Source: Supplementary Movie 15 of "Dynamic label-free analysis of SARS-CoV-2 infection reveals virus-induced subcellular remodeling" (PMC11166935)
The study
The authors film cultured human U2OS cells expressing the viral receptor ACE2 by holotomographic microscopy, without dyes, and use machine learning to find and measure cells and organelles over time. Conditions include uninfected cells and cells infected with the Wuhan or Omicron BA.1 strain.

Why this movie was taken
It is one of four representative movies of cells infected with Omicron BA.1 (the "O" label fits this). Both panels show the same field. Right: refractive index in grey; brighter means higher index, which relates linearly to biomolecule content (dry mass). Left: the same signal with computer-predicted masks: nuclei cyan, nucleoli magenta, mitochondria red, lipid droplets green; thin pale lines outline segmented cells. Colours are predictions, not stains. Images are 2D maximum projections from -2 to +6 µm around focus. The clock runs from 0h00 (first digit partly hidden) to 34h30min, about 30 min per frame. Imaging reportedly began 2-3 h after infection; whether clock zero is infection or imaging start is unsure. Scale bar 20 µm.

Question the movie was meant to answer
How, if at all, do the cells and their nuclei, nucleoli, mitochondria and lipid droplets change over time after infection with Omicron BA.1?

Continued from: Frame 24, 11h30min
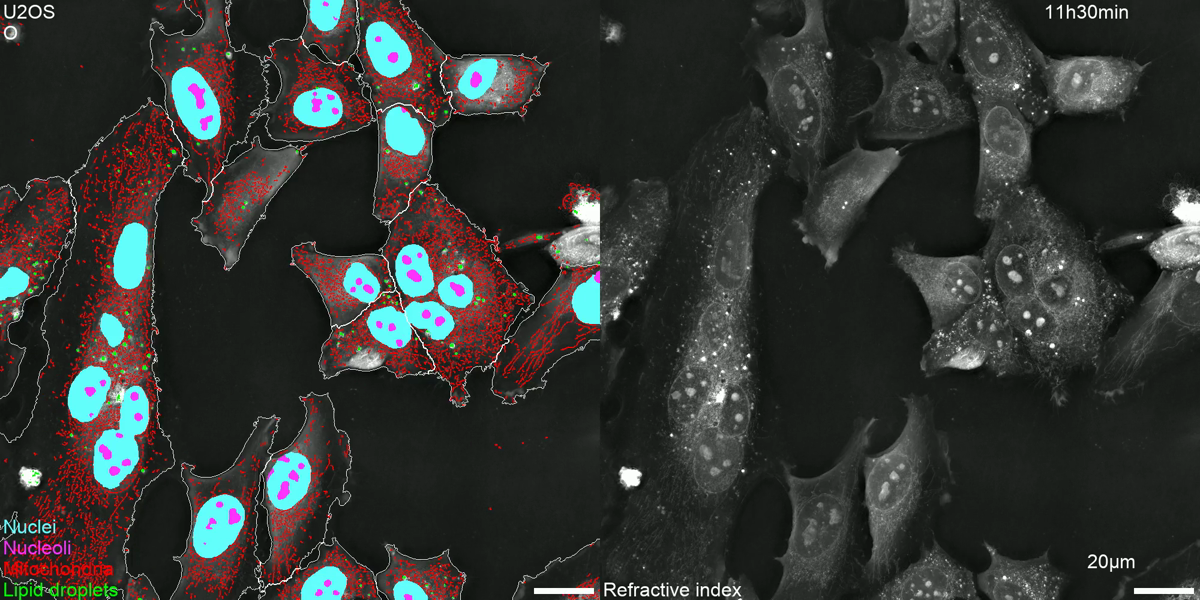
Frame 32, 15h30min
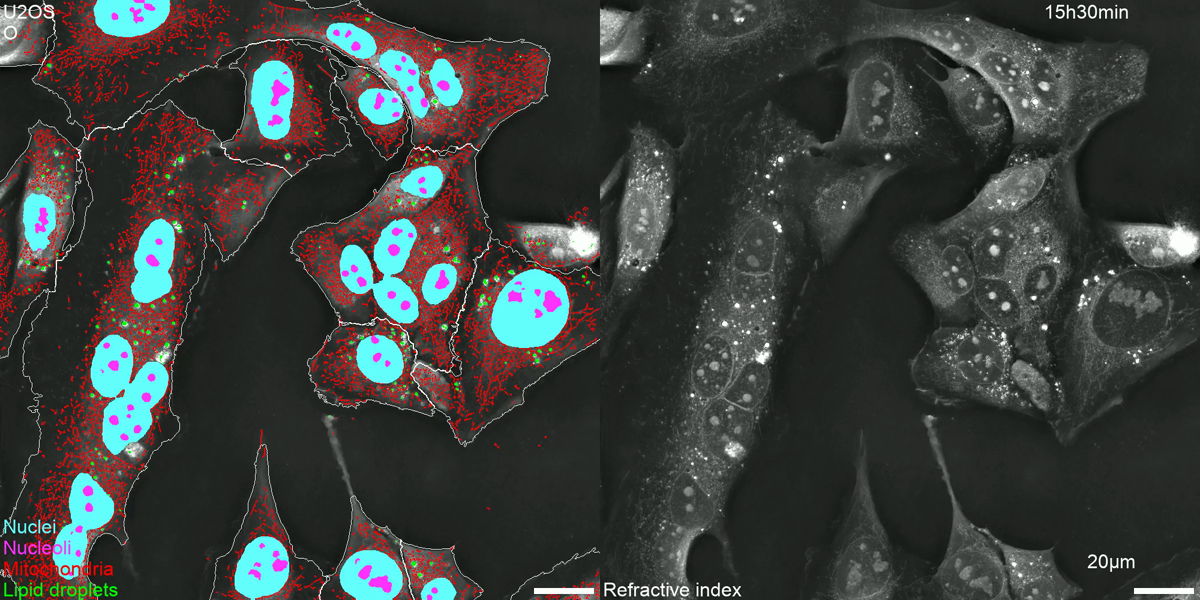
Syncytia are taking in some neighbours, while others only overlie them. In the right-of-centre cluster, the cell above loses its predicted border by 13h00, but it is probably not fused. It stays compact, flattens briefly at 14h30, then becomes a sharp-edged dense body again, about twice as dense as the cytoplasm below it at 15h30; shared cytoplasm should even out. The left neighbour's border, stable until 15h00, is gone at 15h30, leaving five nuclei in one predicted outline, again provisional. A third group has formed at upper right, with three nuclei drawn close. Spike-ACE2 fusion remains the likely driver of the real mergers, though unlabelled.

In the long left syncytium, nuclei now line up along its axis and more join at its lower end, consistent with microtubule transport in a narrow cell. Nucleoli are again predicted in the upper nucleus. The apparent cytoplast also joins this outline at 15h30; fusion needs no nucleus, but overlap is possible.

Predicted droplet area in the field grows by about 40%. Droplets are more evident beside clustered nuclei and around the very large, possibly polyploid, nucleus at the right, so the change is not confined to syncytia. Nucleoli and mitochondria persist, arguing against general collapse.

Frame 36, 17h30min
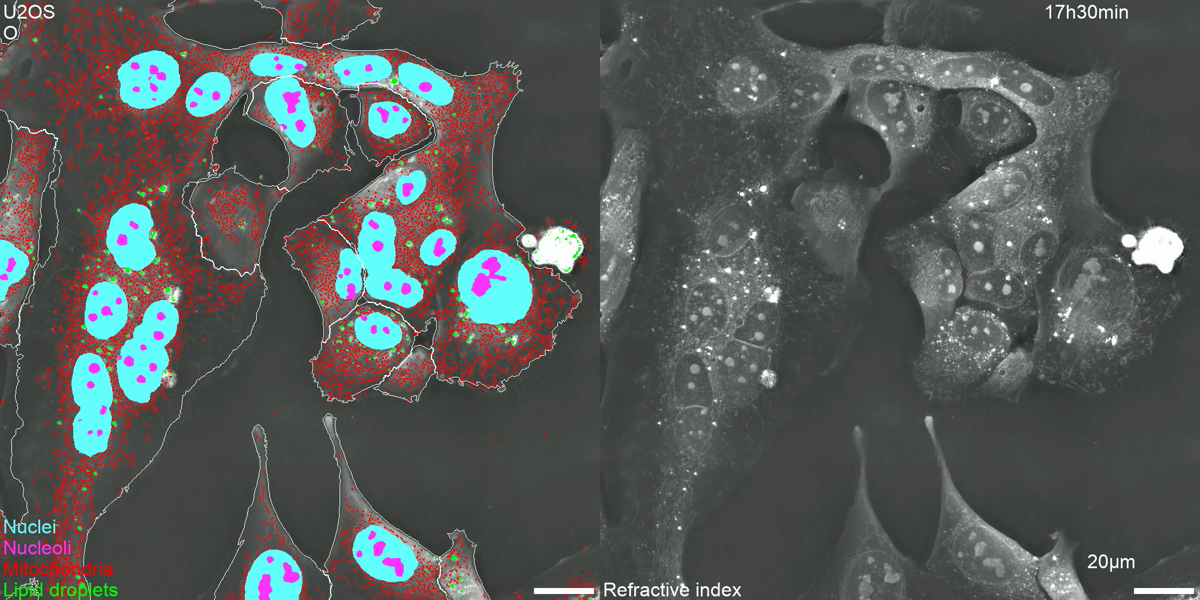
Separate syncytia are now probably joining into one much larger one. The long left syncytium keeps a clear border with the upper group until 16h30. That border is gone at 17h00, and by 17h30 mitochondria occupy the former junction, supporting shared cytoplasm. The upper group also opens into the right-hand cluster at 17h00, and the predicted outline takes in the giant-nucleus cell at 17h30, though this newest merger is provisional. Spike–ACE2 contact at each expanding edge could explain this chain of fusions. Nuclei string out along the upper bridge, while the lower nuclei of the left syncytium move toward its main cluster, probably by microtubule transport.

Two earlier mergers were likely overlap: the right cluster's left neighbour regains its border from 16h00, and the apparent cytoplast is separate again at 17h30.

A dense right-edge cell rounds and blebs violently, probably dying; infection is unproven. Droplets still cluster around syncytial nuclei, and nucleoli persist. Mitochondria look shorter, but the brighter background makes true fission uncertain.

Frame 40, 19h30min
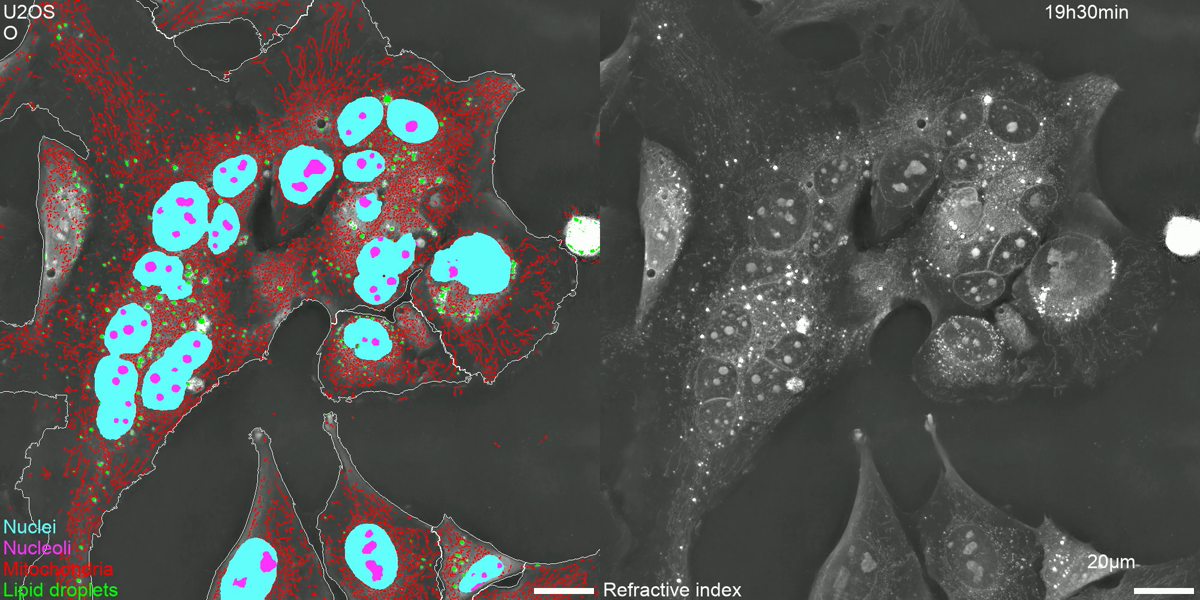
The left, upper and right groups are consolidating into one syncytium, as cytoplasm fills gaps and nuclei are drawn inward. The cell enclosed in the upper-right hollow keeps its border through 18h30, then loses it as the hollow closes. The right cluster's left neighbour loses its border from 18h30. The apparent cytoplast now bridges left and right, with mitochondria continuous across it, making fusion more likely than overlap. A dividing outline at 18h30 vanishes by 19h00, so some junctions remain uncertain; the giant-nucleus cell also regains its border at 18h30–19h00, weakening its earlier merger.

Upper nuclei shift toward the left cluster, the largest by roughly 45 µm in two hours, probably hauled by dynein along shared microtubules. Nucleoli persist, though detection falters in the giant nucleus. Droplets remain perinuclear. Long mitochondrial threads fill the thin margins, arguing against global fission. The blebbing right-edge cell becomes a smooth, dense sphere and never re-spreads, supporting death.

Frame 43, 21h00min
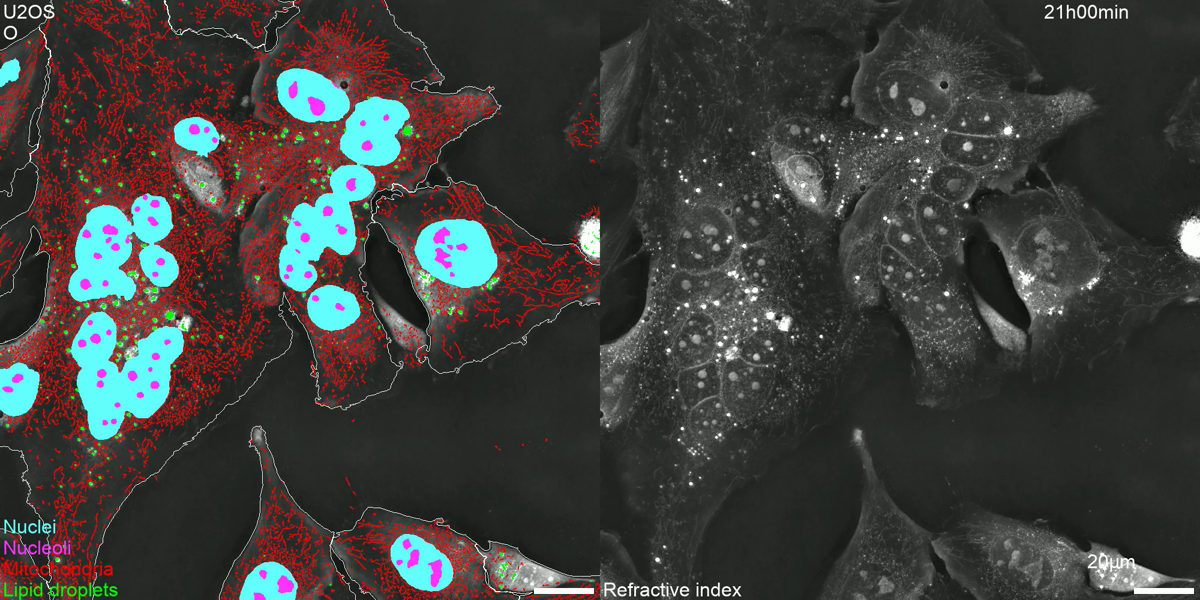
The left and right groups have not stably fused, so my earlier reading of one consolidated syncytium was premature. A border separates them at 20h00 and 20h30. At 21h00 it disappears again as the right cluster reaches leftward, with mitochondria filling the gap; a real merger now is possible but provisional.

Within each group, nuclei keep gathering. The left syncytium draws its bridge nuclei roughly 30 µm into a compact group around droplets, probably by dynein pulling on shared microtubules. The right cluster's ring of nuclei collapses into a chain. The small cell below loses its border only at 21h00, and its nucleus joins the chain's end, suggesting a new fusion.

The dense cell inside that ring, the one that has lain sharp-edged on the cluster since about 13h00 without blending in, compacts sharply by 20h30. What is probably the same cell then lies as a dense spindle between the groups, squeezed out or overlying them rather than fused. The giant-nucleus cell keeps its border and its detectable nucleoli return, so both its earlier merger and nucleolar loss look unlikely. Mitochondrial threads persist; the right-edge sphere does not re-spread.

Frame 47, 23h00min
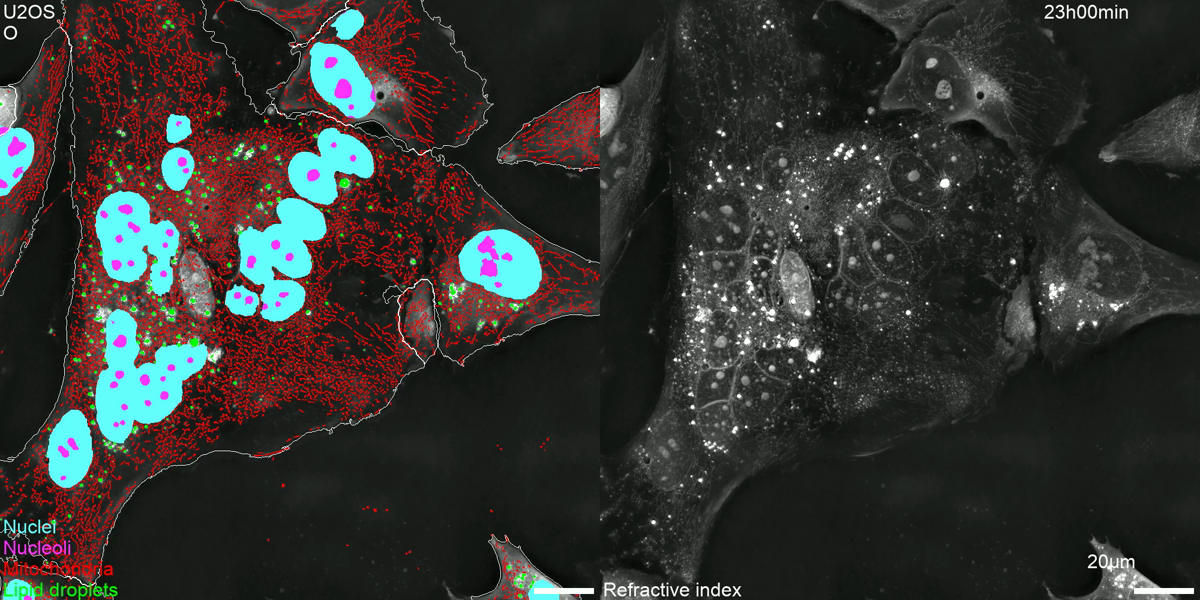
The left and right groups have now probably fused for good: the outline between them, provisional at 21h00, stays open through 23h00. Mitochondria fill the junction, and the notch in the lower margin disappears by 22h30, as expected if one actin cortex now spans both. The two nuclear groups also converge, their gap shrinking from about 35 to 15 µm, probably by dynein pulling along microtubules that now form one network.

The large top cell I had counted in the right group pulls away behind a clear border by 23h00. Its mitochondria radiate as long threads around its own centre, so it probably overlapped rather than fused. Pieces are shorter in the syncytium's crowded core, suggesting local fission or packing.

The giant-nucleus cell closes its slit with the syncytium and loses its predicted border by 22h30, but a dense seam remains, so fusion is unproven. The dense spindle stays sharply bounded, favouring an overlying or enclosed cell. Droplets remain perinuclear and nucleoli persist, so fusion proceeds without general collapse.

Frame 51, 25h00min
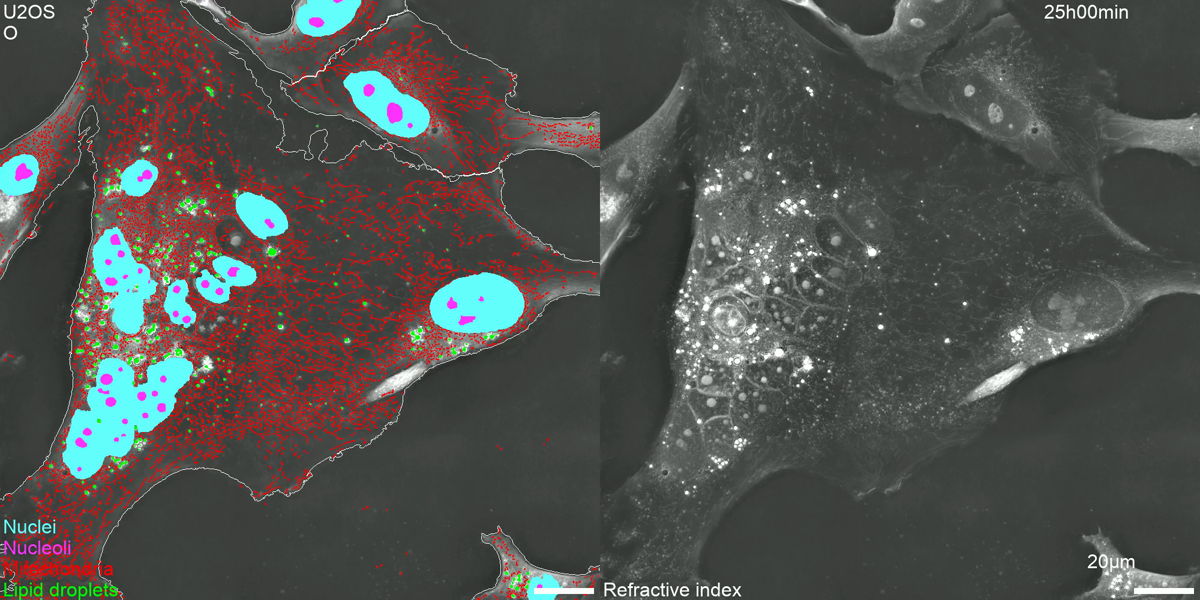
The giant-nucleus cell has now probably fused with the main syncytium. The dense seam between them fades by 23h30, and mitochondria cross the former border through 25h00. Its nucleus stays far out with its own droplets, so cytoplasm has merged before nuclei have gathered. The small dense cell at that seam did not join: it is displaced along the free edge and narrows into a sharply bounded, denser spindle, from retraction or injury.

The older right-hand chain of nuclei moves about 30 µm toward the left groups, leaving a broad, mitochondria-containing but nucleus-free lobe. This fits continued dynein pulling toward pooled centrosomes. Missing nuclear masks in the crowded core are largely detection failures, since nuclear outlines remain visible.

The dense spindle in the core rounds up and by 24h00 is replaced by a concentric, ringed body. An enclosed cell, as in entosis, is possible but unproven.

The top cell stays separate with long mitochondria. Droplets remain concentrated near nuclei, and nucleoli persist.

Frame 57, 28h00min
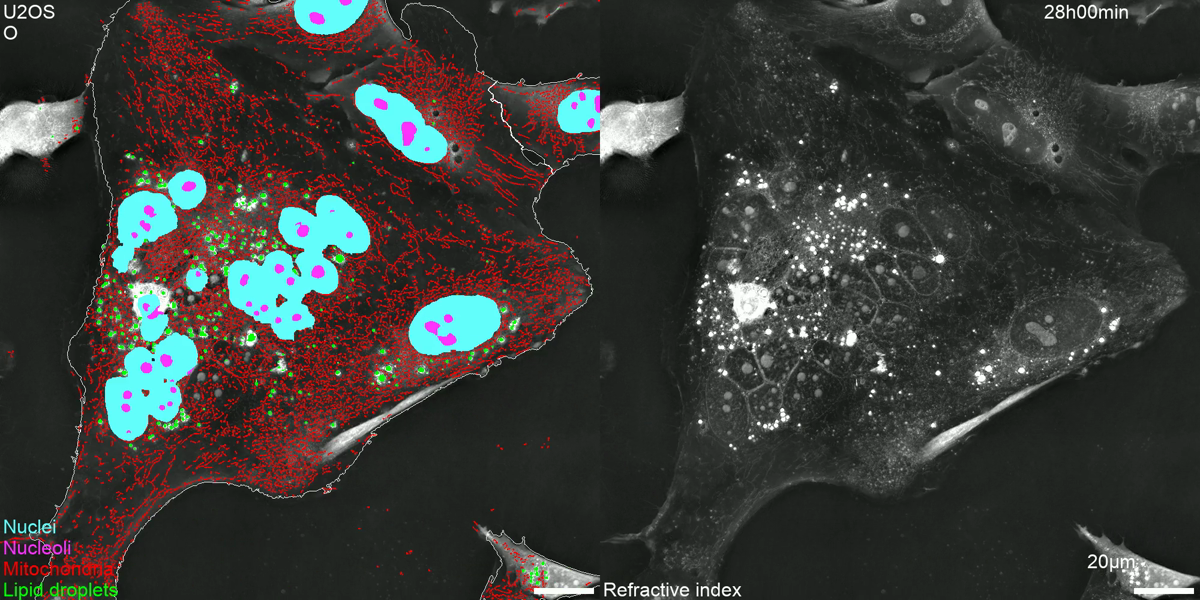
The syncytium is pulling its nuclei toward a shared centre. The right-hand group, now about six or more, had been moving left but reverses and travels some 15–25 µm rightward. The giant nucleus moves slightly inward, by under 10 µm, as the right tail retracts. The space between them halves, from about 55 to 27 µm. Microtubule pulling from pooled centrosomes, plus cortical recoil, probably recentres them. Nuclei press together until only thin, straight seams separate them, and nucleoli persist.

The ringed core body condenses to an irregular, very dense mass from 27h00 onward. An enclosed cell dying inside its host fits, but so does aggregation of dense material.

The left neighbour contracts into a dense body by 28h00, from mitosis or death. The upper cell, gaining low-index vacuoles, loses its border only at 28h00, so fusion is provisional. Droplets stay perinuclear, and long mitochondrial threads in thin margins argue against collapse.

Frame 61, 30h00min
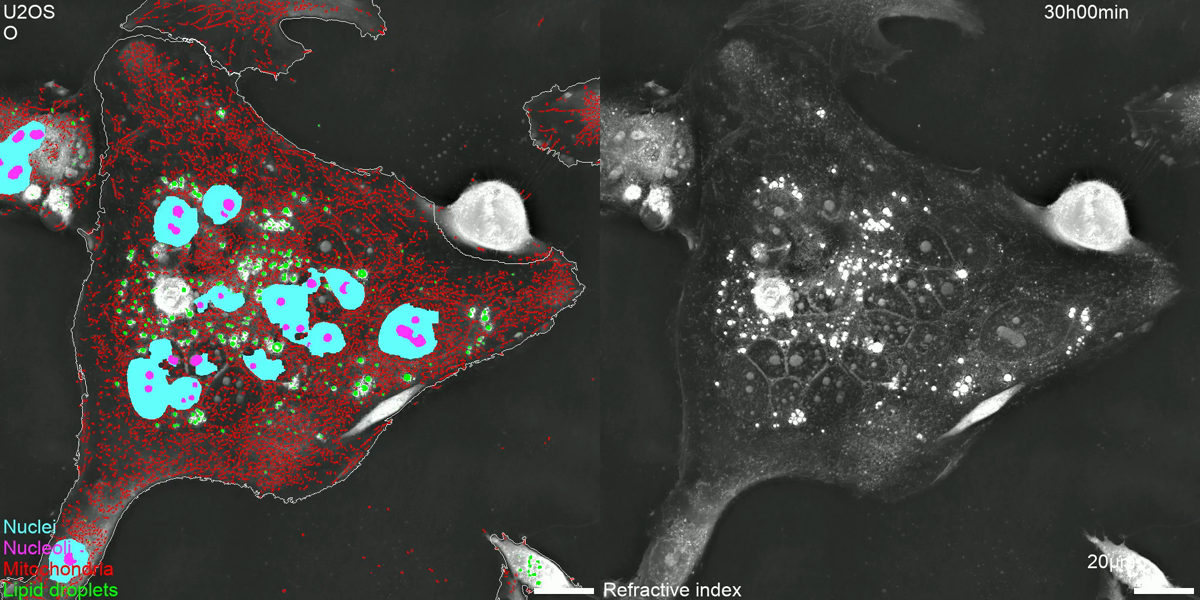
The syncytium keeps centring its nuclei, and its neighbours are resolving into separate cells or new partners. The giant nucleus moves about 15 µm inward, mostly after 29h00, while left-hand nuclei move about 10 µm toward it, fitting microtubule pulling on a shared network. Its cut-off mask is a detection failure, since its nucleoli persist.

The upper vacuolated cell was not fused, as its border returns by 28h30. It retracts, then rounds into a dense sphere by 30h00, either entering mitosis or dying. The left neighbour re-spreads with several predicted nuclei, so its compaction was not death, though dense blebs or attached bodies remain. A dense cell reaches the lower tail at 28h30, flattens, and by 29h30 loses its border, placing a nucleus in the tail: probable but provisional fusion.

The core mass becomes round and ringed again, favouring an enclosed body. Droplets stay clustered. Mitochondria now look shorter even in the margins, suggesting fission, though focus could contribute.

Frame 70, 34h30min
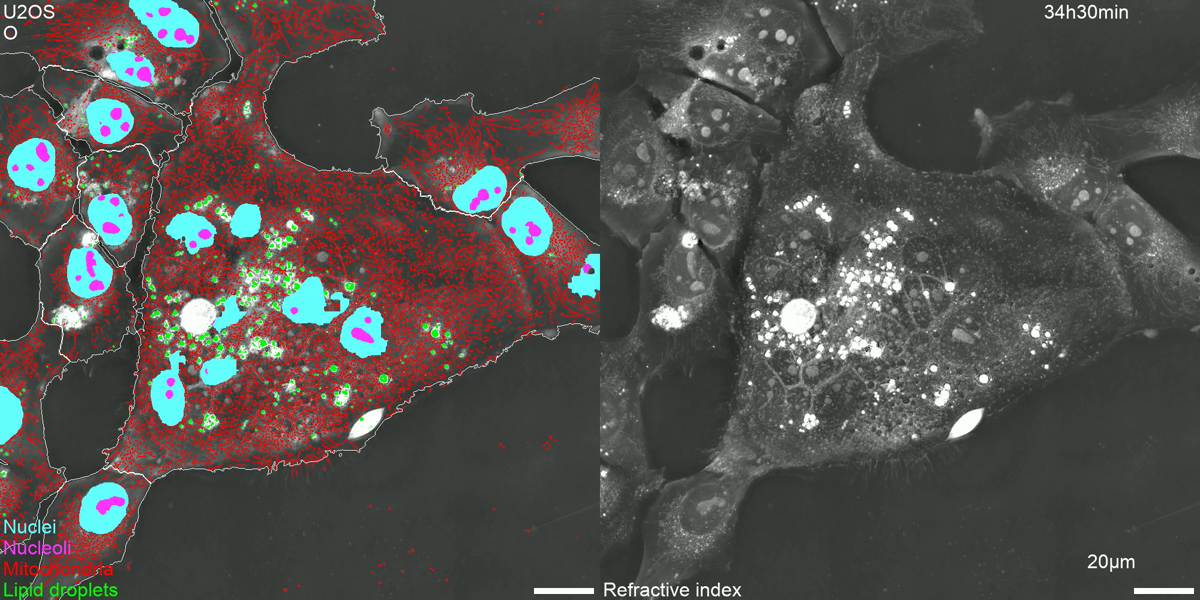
Division and fusion are still running side by side as the movie ends. The upper rounded cell was in mitosis: by 30h30 it is two touching bodies, which flatten by 31h00, and by 32h00 two cells, each with one nucleus, lie on either side of a border. At upper left, a dense round cell gives way at 32h00 to flat cells. Bright granular material lies over one of them and is partly predicted as many small nucleoli; as it clears, the nucleus shows a few round ones. Division beside debris or the break-up of a dying cell could explain this. The left neighbour's several nuclei resolve into separate bordered cells, so they were not a syncytium. The tail cell also regains its border by 34h00, weakening its fusion; the top cell loses its own, but only provisionally.

The syncytium keeps centring its nuclei: the giant one moves steadily about 15 µm inward, crowding the central group. Small low-index vacuoles multiply in its lower cytoplasm, a sign of stress or membrane remodelling whose cause is unknown. The ringed body becomes a smooth, dense sphere, fitting condensation of an enclosed dead cell. Droplets pack the core but their area has levelled off, mitochondria stay short and nucleoli persist. The clearest probable viral effects are therefore fusion and droplet accumulation, not general collapse.

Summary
In SARS-CoV-2 infection, spike made by an infected cell can reach its surface, bind ACE2 on neighbours and fuse their membranes; no virus is labelled here. Until about 7h30, the cells mostly crawled, retracted and divided, with threadlike mitochondria and nucleoli, while lipid droplets, few at first, were already slowly rising. Probable fusion began at 8h00–9h30 and became convincing by 11h30, when several nuclei shared continuous cytoplasm in two groups. These groups recruited neighbours, although some apparent mergers reversed or were overlap. The left and right groups joined lastingly from about 21h00–23h00, and the giant-nucleus cell probably joined by 25h00. Nuclei were drawn together, probably by dynein on shared microtubules, until thin seams separated them. A dense body in the core became ringed by 24h00, condensed, and ended as a smooth sphere. Droplets packed around the nuclei, and small vacuoles multiplied late, while some neighbours still divided around 30–32h. At 34h30 the syncytium remained spread and attached, so fusion had not caused overall collapse.

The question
The movie largely answers it. Single cells at 0h00 and 5h00 become small probable syncytia by 11h30 and one very large one by 23h00; two uninfected movies show separate, mostly single-nucleus cells to 37h. Nuclei cluster and press together, but they also do so in the study's virus-free Syncytin-1 syncytia, so clustering follows fusion itself. Droplets change most specifically: predicted droplet area per cell area rises about 15-fold by 30h, then levels off. It stays flat without infection, does not rise in Syncytin-1 syncytia, and climbs about fivefold in another BA.1 movie, so pooling alone cannot explain it. The study's supplement reports viral NSP3 and dsRNA in cells with large droplets. Nucleoli persist but become smaller and rounder in the syncytium, about 5 µm² on average against 7.5 µm² at the start; Syncytin-1 nucleoli stay larger and irregular. Ragged nuclear masks at 34h30 are largely detection failures. Mitochondria stay threadlike in thin margins at 23h00; their late shortening is only slight at matched background, so fission is uncertain. Attribution to Omicron is now probable, though no virus is seen in this field.

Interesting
First, nuclei keep gathering after fusion, and the giant nucleus moves inward hours after its cytoplasm joins. Centrosomes may pool and pull nuclei through dynein, while cortical recoil contributes. I am confident of the movement, not the motor. Labelling centrosomes and microtubules, then inhibiting dynein or depolymerising microtubules, would test it.

Second, the core body is probably one cell that touched the right-hand cluster from about 13h00, stayed denser and sharp-edged, compacted at 20h30, and became ringed and then a smooth sphere. It may have resisted fusion and been enclosed and killed inside the syncytium, as in entosis; aggregated material or an overlying dead cell remain possible. Confidence is moderate for its identity, lower for the mechanism. Three-dimensional imaging with membrane, LAMP1 and caspase reporters would distinguish them.

Third, some cells touch the syncytium for hours yet keep or regain borders, and nearby cells still divide. They may have little ACE2 or spike-activating protease, or restrict fusion through interferon-induced proteins. Selectivity is fairly sure; its cause is a guess. Mixing differently labelled cells, imaging spike and ACE2, and blocking fusion with antibody would test it.

